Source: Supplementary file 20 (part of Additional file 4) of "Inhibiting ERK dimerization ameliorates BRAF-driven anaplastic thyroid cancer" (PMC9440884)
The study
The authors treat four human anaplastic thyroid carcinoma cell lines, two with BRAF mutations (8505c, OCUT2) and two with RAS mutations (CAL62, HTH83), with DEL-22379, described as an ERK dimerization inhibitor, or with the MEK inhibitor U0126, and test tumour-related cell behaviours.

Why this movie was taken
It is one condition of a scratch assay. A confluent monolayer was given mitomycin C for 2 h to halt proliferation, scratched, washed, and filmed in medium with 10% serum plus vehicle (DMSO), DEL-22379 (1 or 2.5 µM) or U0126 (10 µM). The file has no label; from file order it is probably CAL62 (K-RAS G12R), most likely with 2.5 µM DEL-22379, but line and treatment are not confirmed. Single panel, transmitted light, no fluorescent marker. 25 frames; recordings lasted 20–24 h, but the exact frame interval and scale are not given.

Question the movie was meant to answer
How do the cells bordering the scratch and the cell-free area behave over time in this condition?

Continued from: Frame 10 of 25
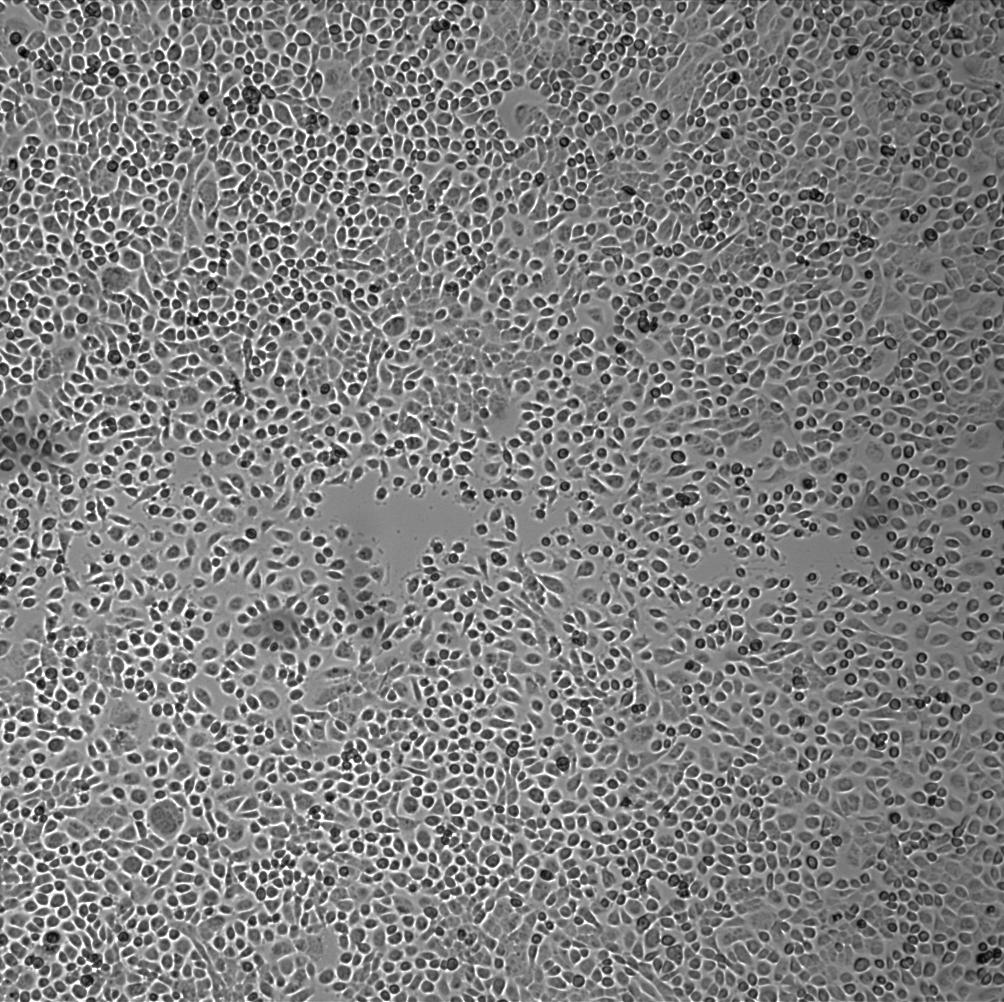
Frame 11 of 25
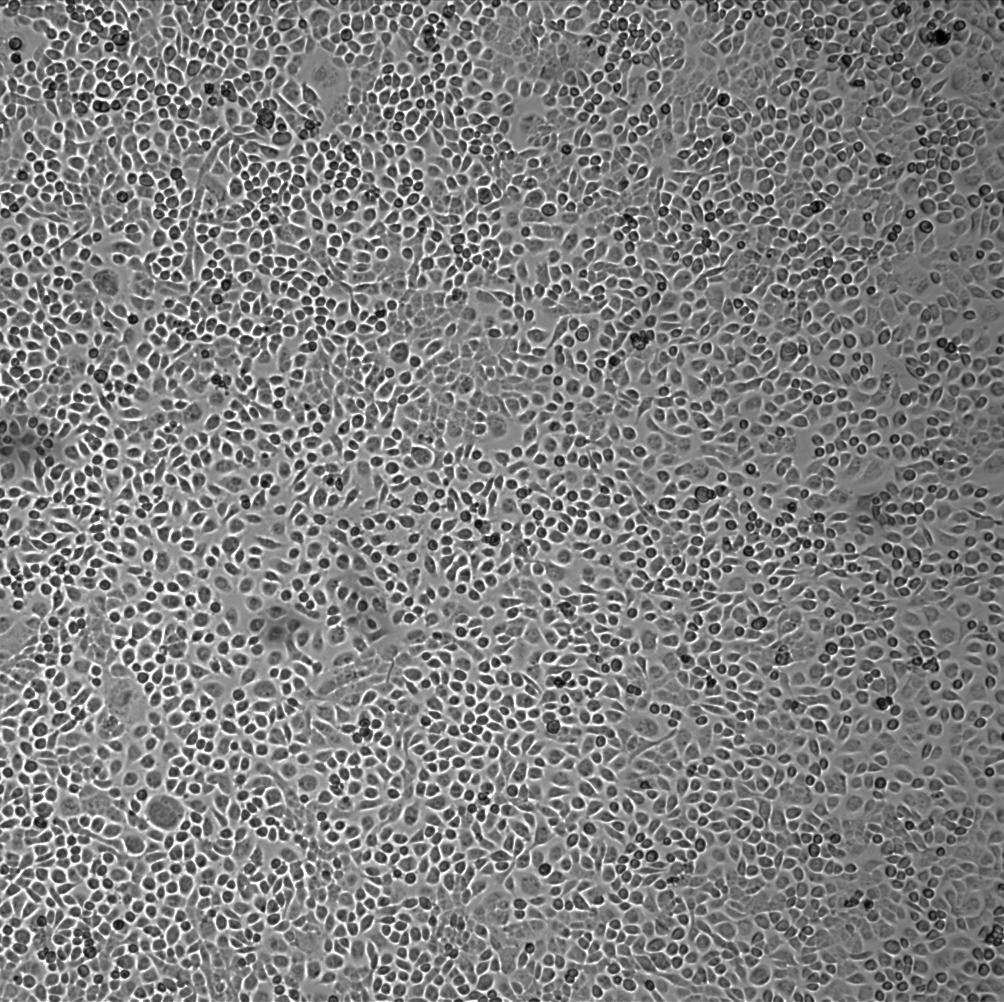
The cells have closed the wound: both remaining pockets have filled within this interval, and no continuous cell-free strip is left. The central pocket was only about five or six cell diameters across, so cells converging from all sides could fill it at or slightly above their earlier pace.

The former gap is now populated by compact, teardrop- and spindle-shaped cells, with small spaces still between many of them and no visible seam. They are more evenly spread than in the last frame, while spaces also persist deep in the upper sheet, where giant flattened cells lie exposed. This fits crowded cells redistributing into open area, with division blocked, rather than sealing epithelial junctions.

Closure came before the recording's midpoint, so this treatment did not prevent it. Serum-driven PI3K–Rac signalling could sustain migration despite ERK-pathway inhibition, but this is a guess, and any delay still needs the matched control.

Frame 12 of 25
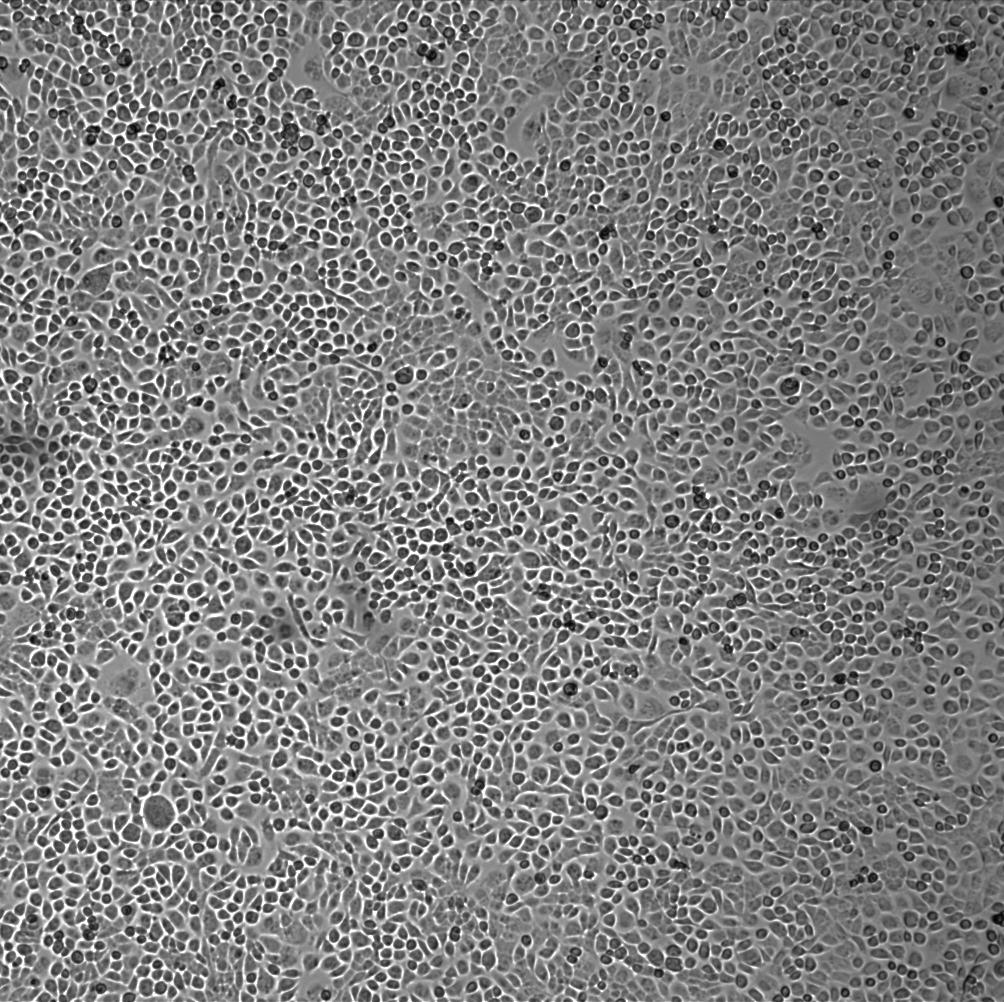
The cells keep moving after closure, now redistributing within a joined layer. In this interval they fill many of the small spaces left across the former gap, so cell density there approaches that of the flanking sheets, and the old wound is hard to place. With division blocked, the extra cells probably came from the crowded flanks, although flattening may also cover some space.

Cells deep in the upper sheet also change neighbours: the surroundings of a giant cell and a long spindle cell are rearranged, while these two stay nearly in place. The giant cell itself goes from a rounded to a more angular outline, so it can still remodel its shape. Contact has therefore not visibly arrested movement, though slowing cannot be measured without tracking.

Many cells in the former gap now touch on several sides and look more polygonal, beside others that remain spindle-shaped. Crowding alone could cause this; it does not show that they have formed stable cadherin junctions.

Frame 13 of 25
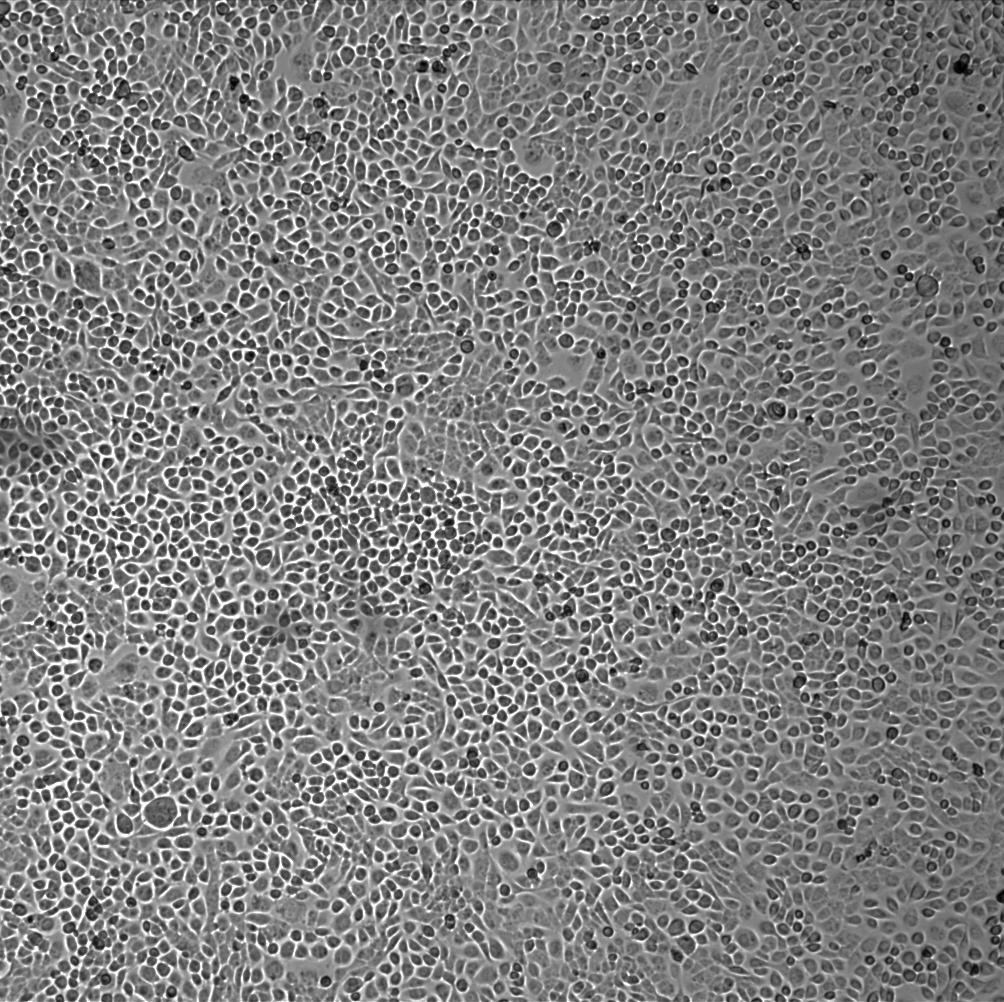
The joined layer remains fluid: two frames after closure, compact cells are still changing neighbours, in both the former gap and the flanks, by enough that few can be matched between frames. There is no free edge left to bias them, so this is probably undirected crawling, using the same actin protrusion and adhesion turnover that closed the wound. Weak cell–cell adhesion would let them slip past one another instead of jamming.

The large cells change by shape more than place. In the upper sheet, a giant cell barely moves while its neighbours turn over. Elsewhere in that sheet, a large, smooth, round cell now stands almost exactly where a flat cell with a visible nuclear region lay in the last frame, so that cell has probably rounded up within one interval, as a cell does when it enters mitosis or loses adhesion. The lower giant cell also stays round. Some pale patches shrink while others open, so spaces are being redistributed, not simply filled. Parts of the former gap are now packed as tightly as the flanks. This argues against lasting contact arrest so far, but says nothing specific about ERK.

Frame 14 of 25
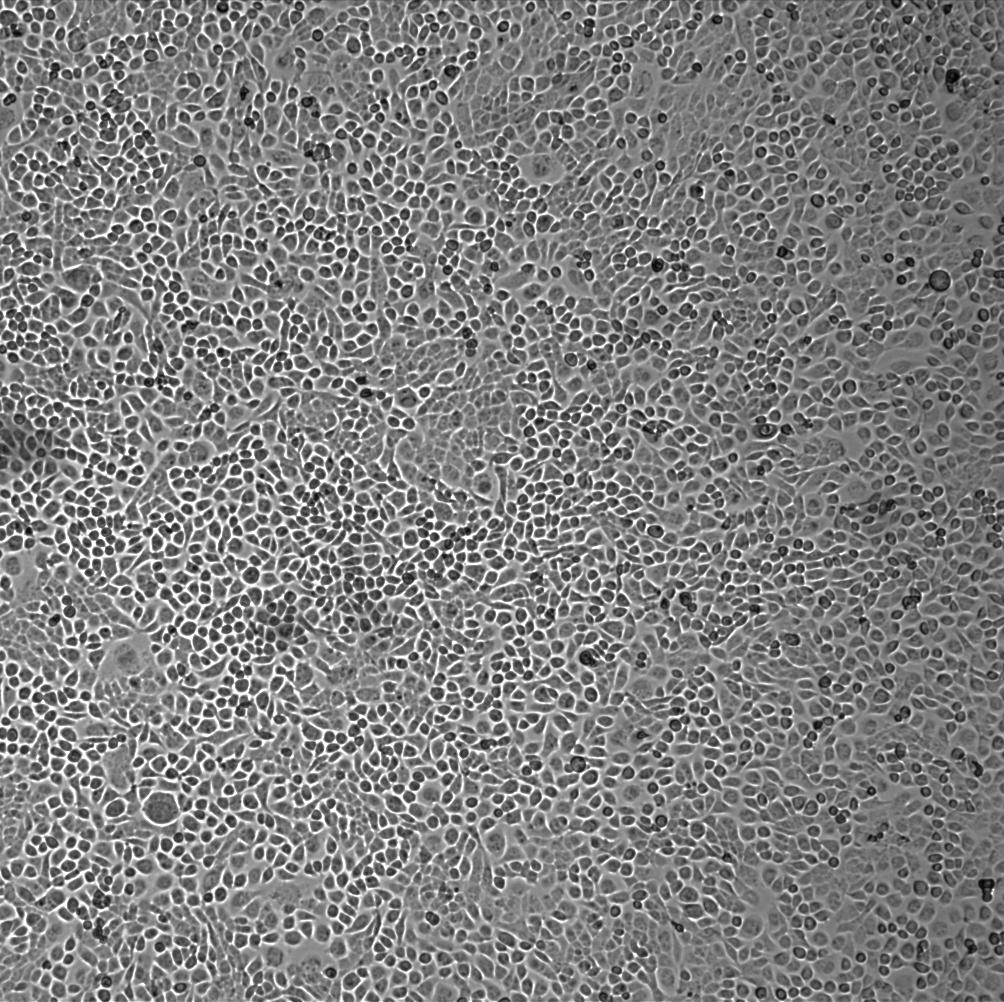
The joined layer is still rearranging, with no sign that contact has arrested its cells. In the upper sheet, compact cells have moved over or into two pale patches exposed in the last frame, while a new crescent-shaped space has opened beside a broad, flat cell whose nucleus is now visible. Because spaces close and reopen within one interval, the cells probably exchange places by undirected crawling, with flat cells lying partly beneath or between them.

The large cells mostly hold position but can still remodel. On the lower side, a flat cell that was drawn out has become a broad fan, probably through actin-driven spreading, although departing neighbours could also have uncovered it. The upper giant cell shifts only slightly. The two large, round cells, one on the lower side and one in the upper sheet, stay smooth and rounded; each stands where a flat cell lay earlier, so they have lost spread area rather than failed to gain it. Some neighbouring compact cells now lie elongated in parallel, suggesting brief local streaming or crowding rather than a lasting order. With the wound closed, none of this reveals how ERK inhibition affects directed migration.

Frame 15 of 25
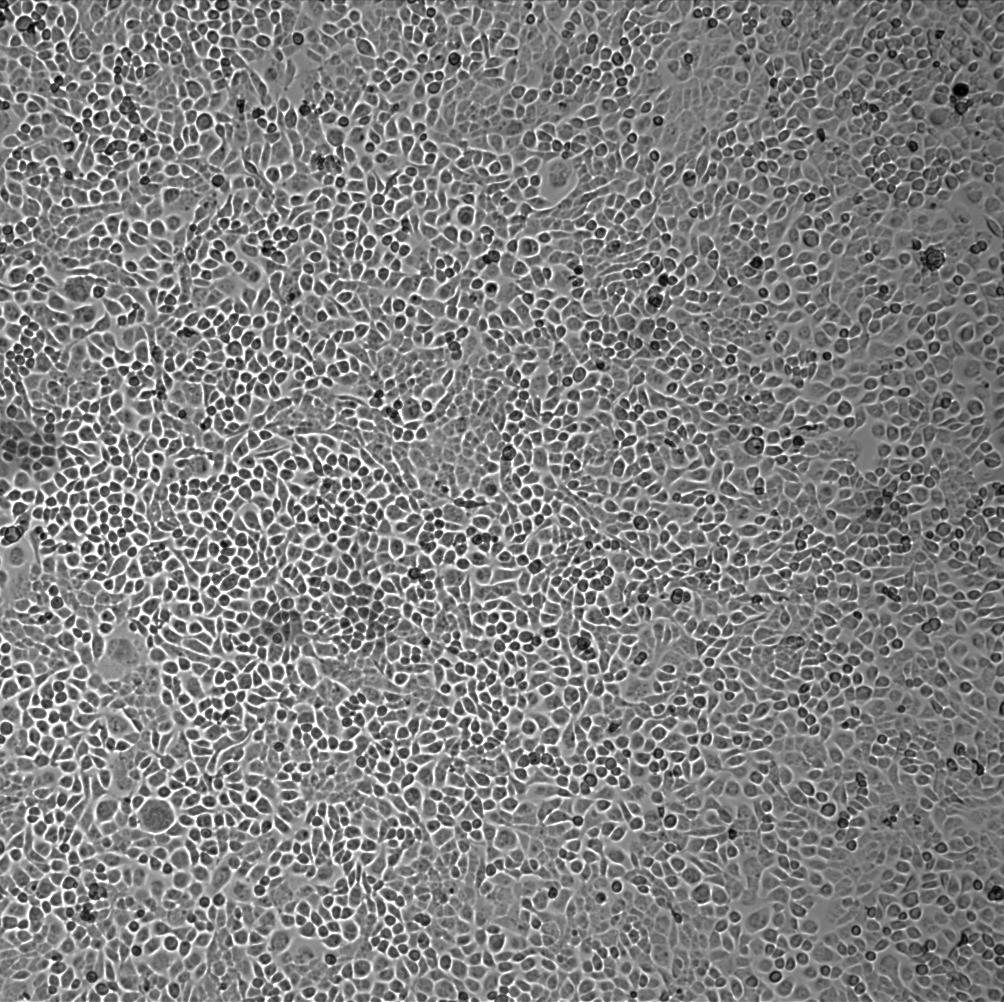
One large, round cell in the upper sheet has probably begun to die: smooth-edged in the last frame, it is now a knobbly cluster of blebs at nearly the same place. In apoptosis, caspases activate ROCK1, and actomyosin contraction then drives the membrane out into blebs and fragments. Mitomycin C's DNA crosslinks or a failed mitosis could be the trigger, as could the inhibitor, but one cell without a control or caspase marker cannot tell these apart. The other large, round cell on the lower side stays smooth and unspread, so the two were not in the same state.

Around them, the compact cells keep exchanging places. The crescent-shaped space seen last time is now largely occupied, while a smaller bare patch nearby persists. The lower fan-shaped cell has lost much of its clear outline as compact cells crowd over or around it, which supports reversible covering and uncovering. Motility therefore continues well after closure, and death is not visibly widespread.

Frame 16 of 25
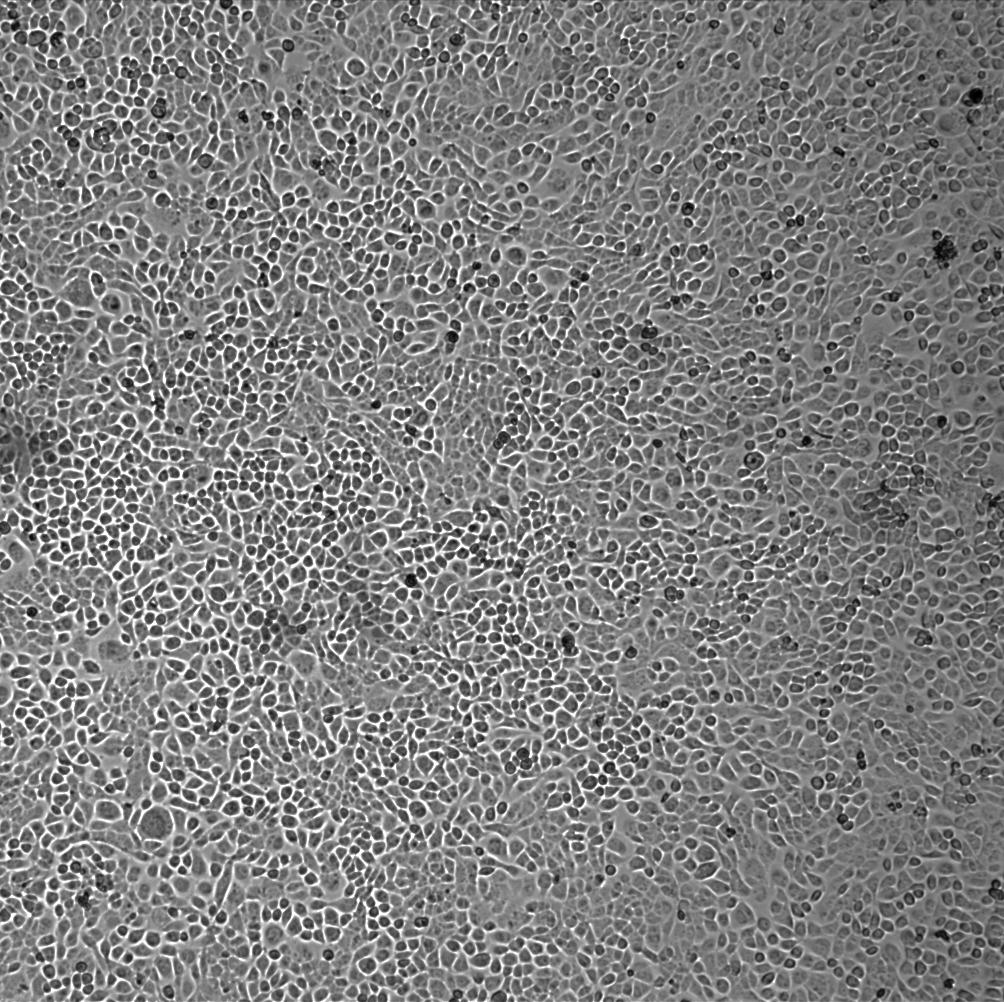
The blebbing cell in the upper sheet has broken down further, strengthening the case that it is dying. Its knobbly cluster is now darker, more ragged and displaced by about one cell diameter, as expected if its contents are condensing and fragmenting while its adhesions loosen. This fits late apoptosis, perhaps with secondary membrane rupture, but without a marker other forms of death remain possible. The large, round cell on the lower side stays intact, its outline now more angular where neighbours press against it, and there is no visible wave of death around either cell.

The compact cells remain motile. They have narrowed the bare patch that persisted last time, while another pale space has opened nearby where cells lay before. The upper giant cell is also harder to see, probably because small cells have moved over or against it. Cells are therefore still trading places without an obvious net direction, and crowding has not yet jammed the layer.

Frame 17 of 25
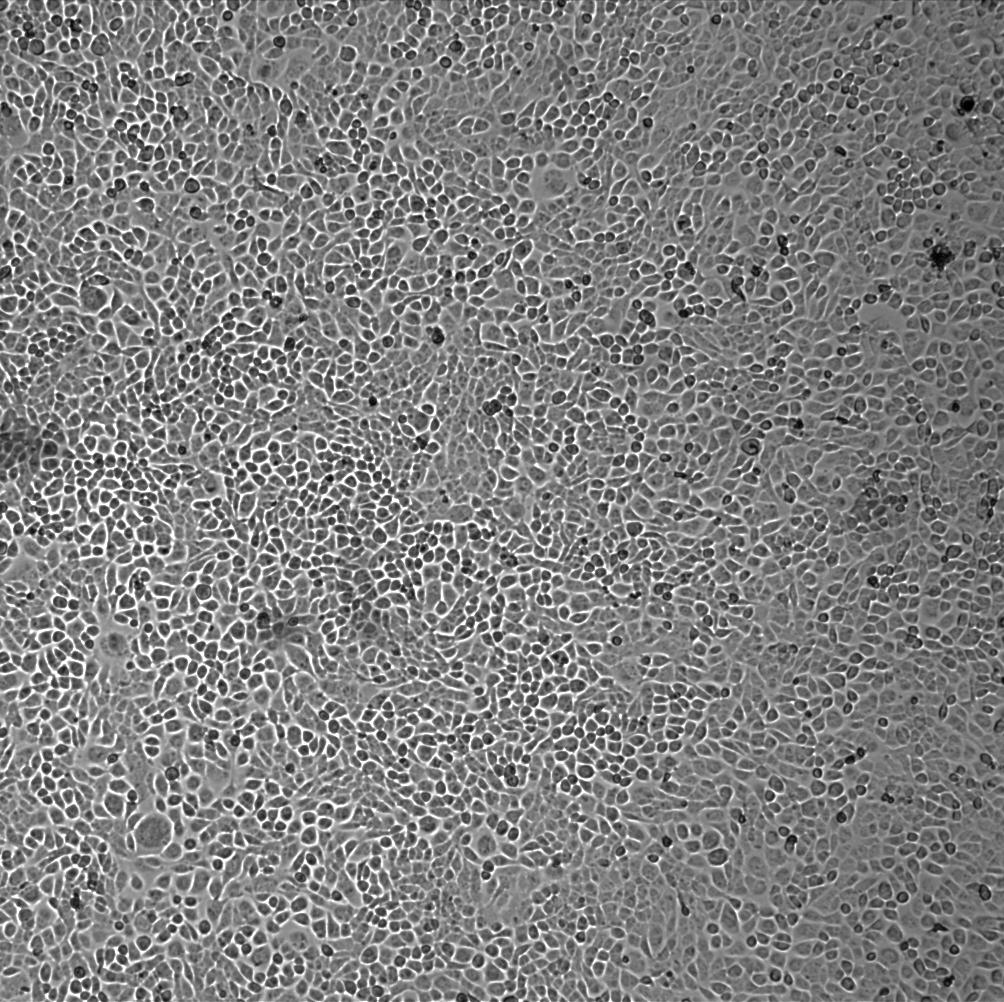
The compact cells are still crawling over and between the large flat ones, and this interval shows the covering to be reversible. In the upper sheet, the giant cell that was hard to see last time is exposed again, its nucleus and pale cytoplasm visible in nearly the same place, so it had probably been overlain rather than displaced or lost. On the lower side, a flat cell now shows its nucleus and several drawn-out processes. In the former gap, elongated cells have narrowed one pale patch while another flat cell has become visible nearby. Weak adhesion between cells probably allows this exchange, which still lacks an obvious shared direction.

The large, round cell on the lower side has regained a smoother outline, with a pale margin where neighbours have eased away, so its angularity probably reflected local crowding. The dying cell remains a dark, ragged cluster with little further displacement, and death still has not visibly spread from it.

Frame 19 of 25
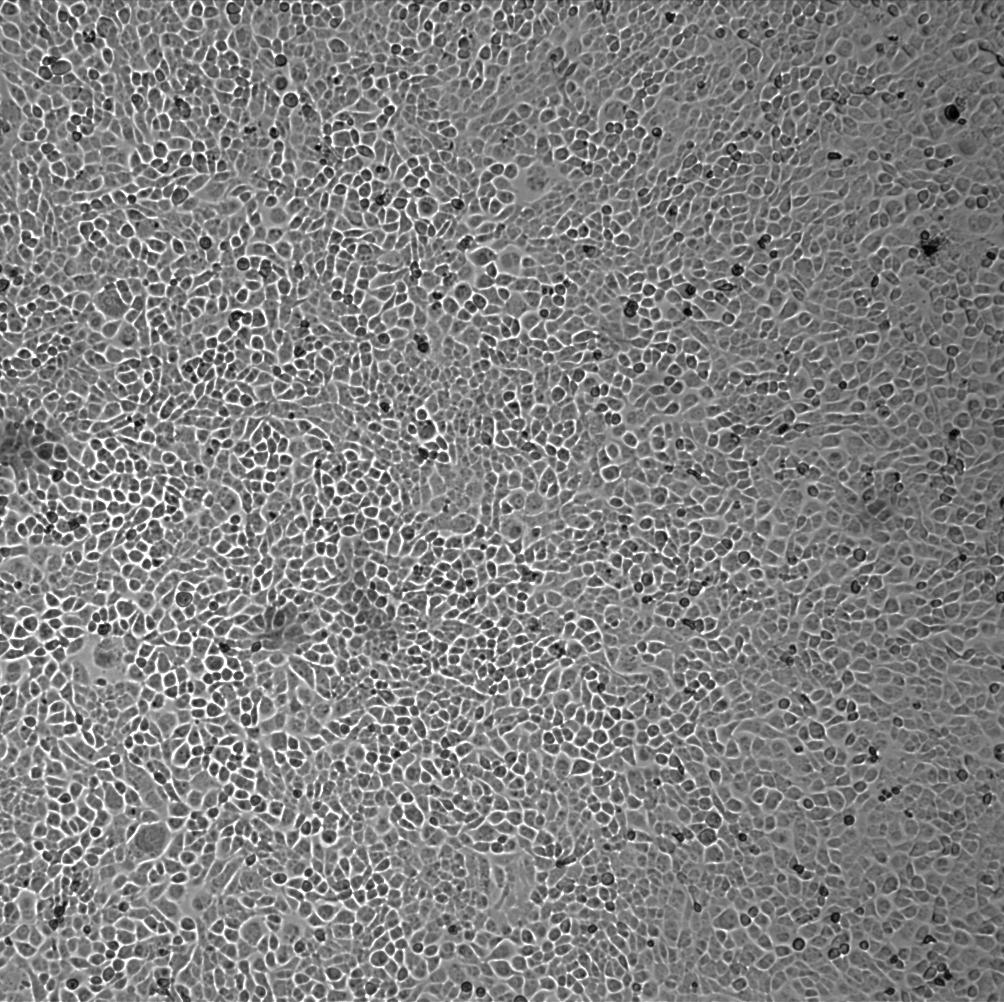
The compact cells are still trading places over and between the large flat ones, roughly eight frames after closure, so crowding has not arrested them. In the upper sheet, the giant cell stays exposed and nearly in place while its neighbours turn over; its nuclear region now looks clumped, perhaps lobed or multiple nuclei, which would fit polyploidy. The flat lower-side cell that had drawn-out processes now shows a wide, pale apron. It probably spread by actin-driven protrusion as neighbours moved off, though uncovering alone could explain it. Nearby, another flat cell has emerged, while the pale patch close to the dying cell has largely been occupied.

The large, round lower-side cell remains intact but has lost much of its bright rim and has a polygonal edge in contact with its neighbours. Compact cells pressing back could do this, but a dimmer rim also fits a lower, flatter cell, so it may be starting to respread. The dying cell is now a smaller dark cluster, shifted by about one cell diameter, as expected for shrinking, poorly attached remains. Death is still not visibly widespread.

